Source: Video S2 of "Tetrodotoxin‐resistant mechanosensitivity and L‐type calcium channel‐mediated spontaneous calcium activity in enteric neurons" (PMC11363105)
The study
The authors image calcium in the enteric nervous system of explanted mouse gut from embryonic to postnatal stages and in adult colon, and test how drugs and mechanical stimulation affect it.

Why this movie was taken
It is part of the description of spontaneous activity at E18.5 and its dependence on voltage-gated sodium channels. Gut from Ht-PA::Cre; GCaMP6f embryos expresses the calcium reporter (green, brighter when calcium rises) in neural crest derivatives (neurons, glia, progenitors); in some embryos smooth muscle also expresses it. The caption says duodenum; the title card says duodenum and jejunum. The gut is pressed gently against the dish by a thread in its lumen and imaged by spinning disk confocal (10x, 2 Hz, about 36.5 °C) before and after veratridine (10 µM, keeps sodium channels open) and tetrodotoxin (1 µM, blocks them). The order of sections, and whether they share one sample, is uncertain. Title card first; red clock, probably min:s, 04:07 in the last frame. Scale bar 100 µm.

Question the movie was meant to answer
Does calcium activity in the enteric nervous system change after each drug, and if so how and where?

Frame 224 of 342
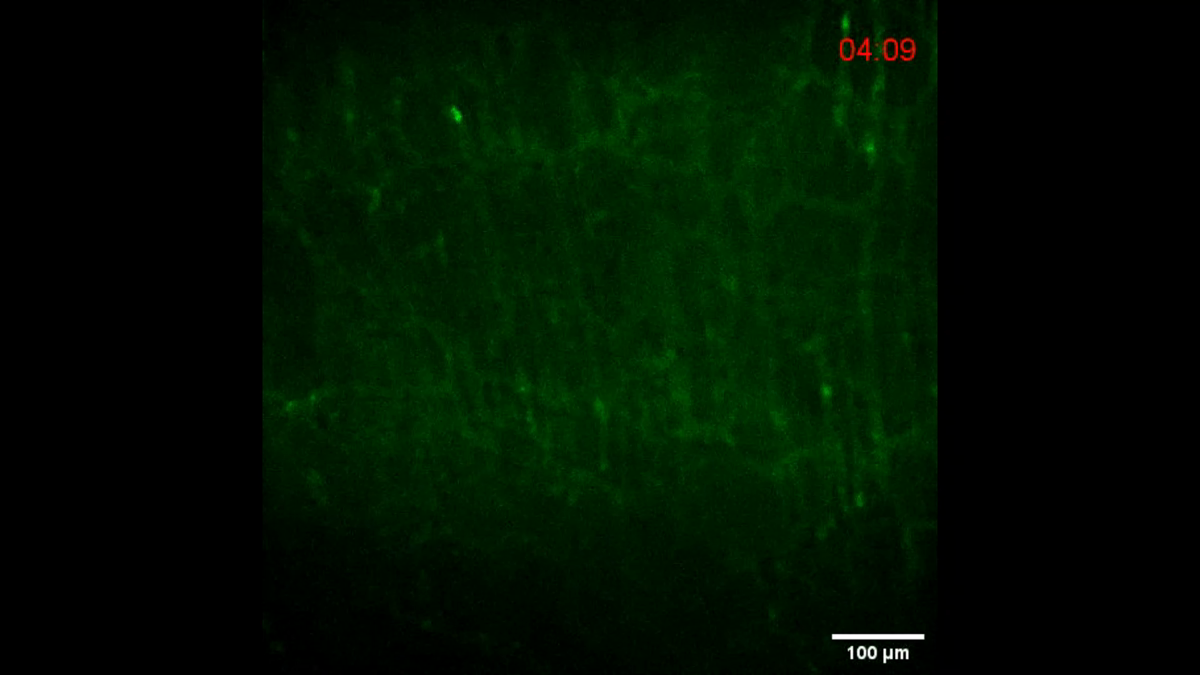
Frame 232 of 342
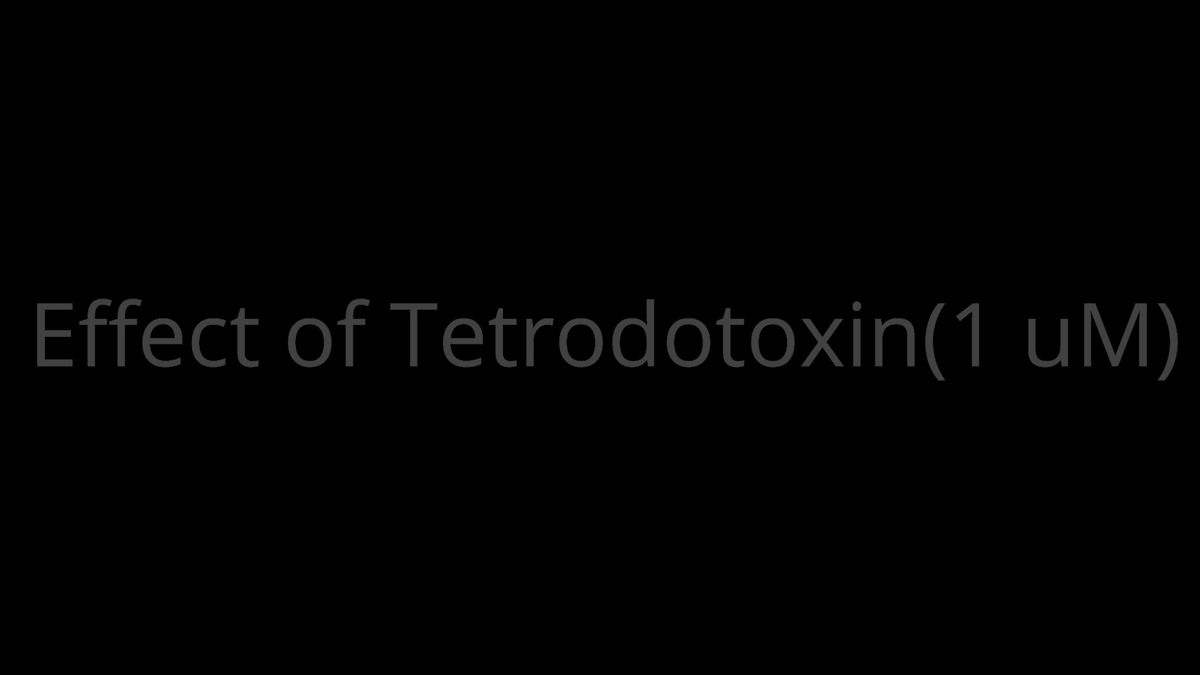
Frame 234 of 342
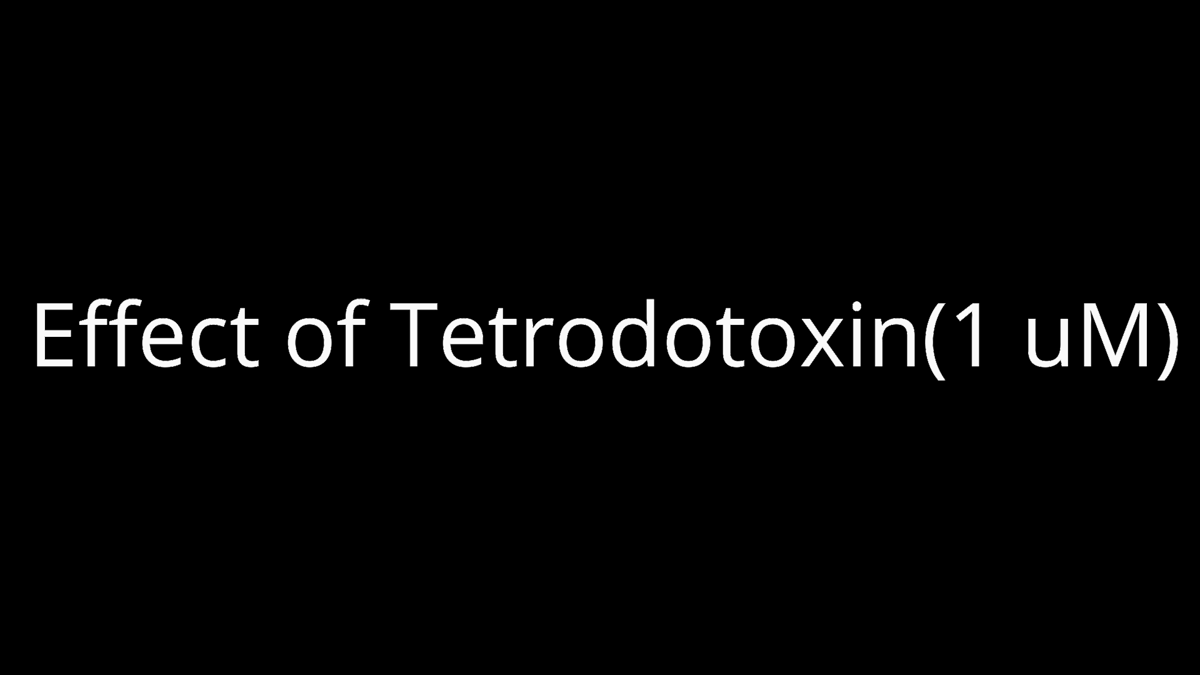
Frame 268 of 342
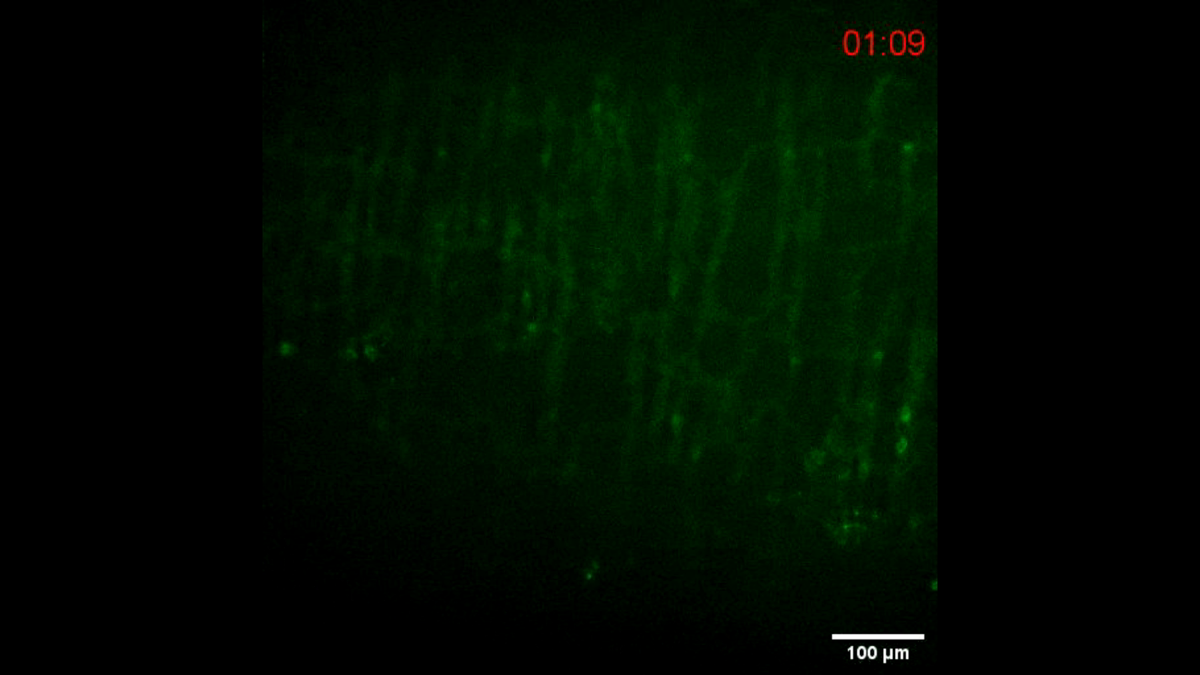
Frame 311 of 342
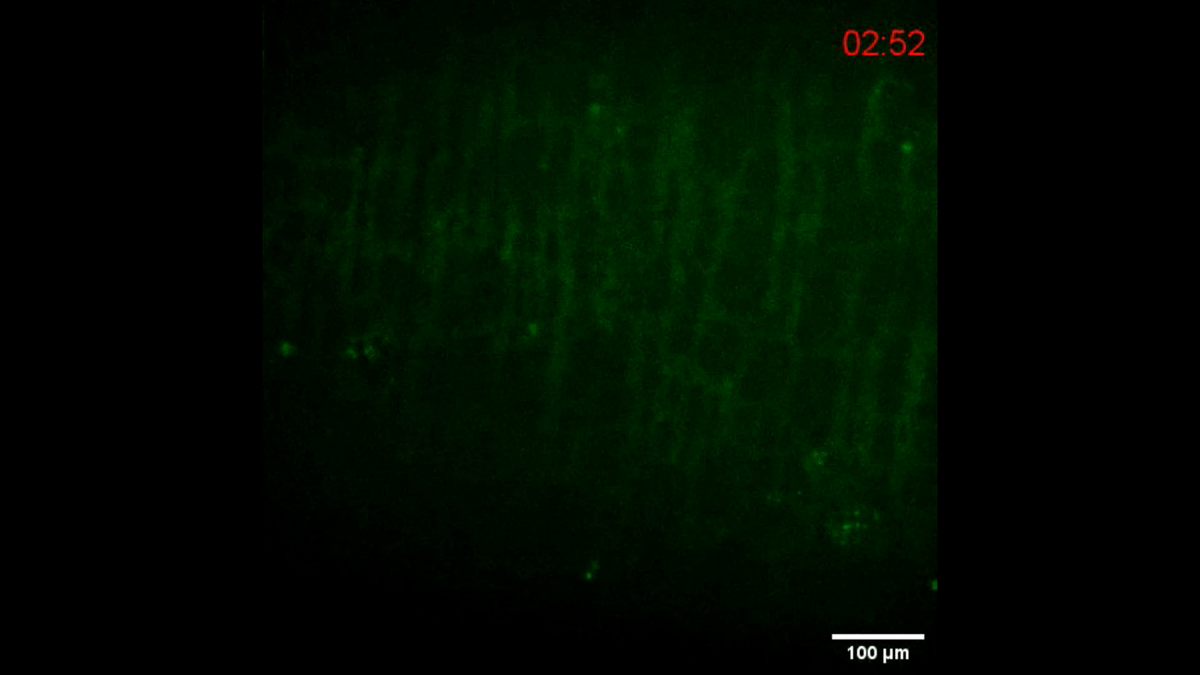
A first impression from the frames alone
The tissue under the tetrodotoxin heading starts out flashing faster than the veratridine tissue and far faster than the apparent baseline. Seen: about 27 bright flashes in the 14 s from 01:14 to 01:28, against about 70 per minute under veratridine and about 14 in 80 s in the first section. Inference: if this gut had no drug yet, E18.5 spontaneous activity varies so much between preparations or moments that one quiet baseline is a weak reference for the veratridine rise. If veratridine was still present, the silence is a block of drug-driven firing, not of spontaneous firing. The fields differ in focus and region, so the rates are not strictly comparable.

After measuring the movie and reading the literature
Tetrodotoxin clip starts at veratridine-like activity, then silences
In the one clip meant to show a nerve toxin silencing the unborn mouse gut's nervous system, the gut first flashes about as often as the drug-stimulated gut for some 20 seconds and then goes quiet, but the film does not show whether that early flashing was natural or left over from the stimulating drug.

What was the gut doing before tetrodotoxin (TTX) silenced it? The film cannot say: TTX addition, bath contents and the first 69 s are not shown. What can be seen, in this one recording, is a real burst. Single cells flash asynchronously along the strands: 31 of 37 detected onsets fall in the first 19 s (about 97/min), then firing decays with a time constant of about 14 s, with none after frame 292 at that threshold. Lower thresholds leave 1-3 late onsets, and noise-level ones leave more. The tissue does not move and brightness is nearly constant, arguing against splice, focus loss and bleaching. TTX washing in is the best explanation, but inferred.

The first reader's ranking needs narrowing. The start is far above the first section (2-15/min before it slides), but not reliably faster than veratridine: 97 against 80/min at one threshold, 128 against 137 at another, 178 against 239 at the lowest. 'At about the veratridine level' is supported. Per strand area I estimate 0.3-2, 10-17 and 17-22 Hz/mm2 for first section, veratridine and TTX start; a coarse mask gives lower values in the same order.

The paper's plots sharpen the question. None of ten controls for TTX exceeds 2.9 Hz/mm2; veratridine gives 11-18. The clip's start lies above all ten, although my short window and detector are not the authors' averages. The ten control points look the same in Fig 1c and 1d. Shared guts dosed in sequence, with veratridine still present, would fit and would make the clip a block of drug-driven firing; reused controls would fit equally without it. I put veratridine at about 45%.

The main rival, a very active untreated gut (about 40%), is credible: the same paper plots untreated E18.5 duodenum at about 7-19 Hz/mm2 in Fig 1e and means of 5-9 in Fig 2, and untreated S4 and S5 differ threefold. Flash durations lean, inconclusively, this way. A transient from pipette mixing (about 10%) remains possible.

Either way, the 'more than 10-fold' veratridine rise rests on the lowest baseline plotted, as the reader suspected; counting settings, cameras or cohorts may explain that. The paper reports the final silence and plots the spread, but not the burst or dosing order. The value is a caution about movie and baseline, not new biology. The original file with drug-addition times would settle it.

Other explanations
1. Untreated but very active gut, TTX washing in (~40%). For: untreated duodenum means ~1.6 (1c,d), ~5.4 and ~6.5 (2c,d), ~8 and ~9 (2a,b), ~11 Hz/mm2 (1e); S5 untreated is vigorous; short flashes. Against: above 10 of 10 controls in its own panel.
2. Transient from pipette mixing in a mechanosensitive tissue (~10%). For: drugs are mixed by pipette; pinch and pressure raise calcium despite TTX. Against: asynchronous single-cell flashes, no displacement. Not testable: 69 s missing.
3. Light-onset transient or bleaching (<5%). Against: veratridine and S5 sections do not collapse. For: S4's first 16 s is its busiest (10 onsets).
4. Focus, splice or display artefact (<3%). Against: shift <=0.22 px, stable structure. Haze and display scaling still make cross-section rates approximate.

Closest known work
Nearest opened: PMC11363105 (source): same movie; reports TTX abolition and veratridine rise, and plots the spread of untreated rates. Left as new: only the unreported veratridine-like start of this one clip and the apparent reuse of controls. PMC12534579 (passages opened): veratridine activates, TTX inhibits, mouse colon myenteric neurons by fixed-tissue markers; no live time course. PMC8775721 (abstract only): veratridine and calcium in pituitary cells. PMC4639702 (abstract only): GCaMP imaging of adult colon. TTX block of veratridine-opened sodium channels is textbook knowledge, not tested here. Hao et al. 2017, cited in the source, was not found by search.

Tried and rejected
'Faster than veratridine': depends on threshold and scaling. Events in frames 104-110: motion. Flash duration as a sign of veratridine: inconclusive, and leaning against it. Late rise in the S4 drug section: moving bright debris in the projection. S4/S5 rates not compared with S2 in absolute terms (scale and noise differ). First strand-area script returned nothing, rerun in a check. Folder other6, already in the sandbox, was not used.

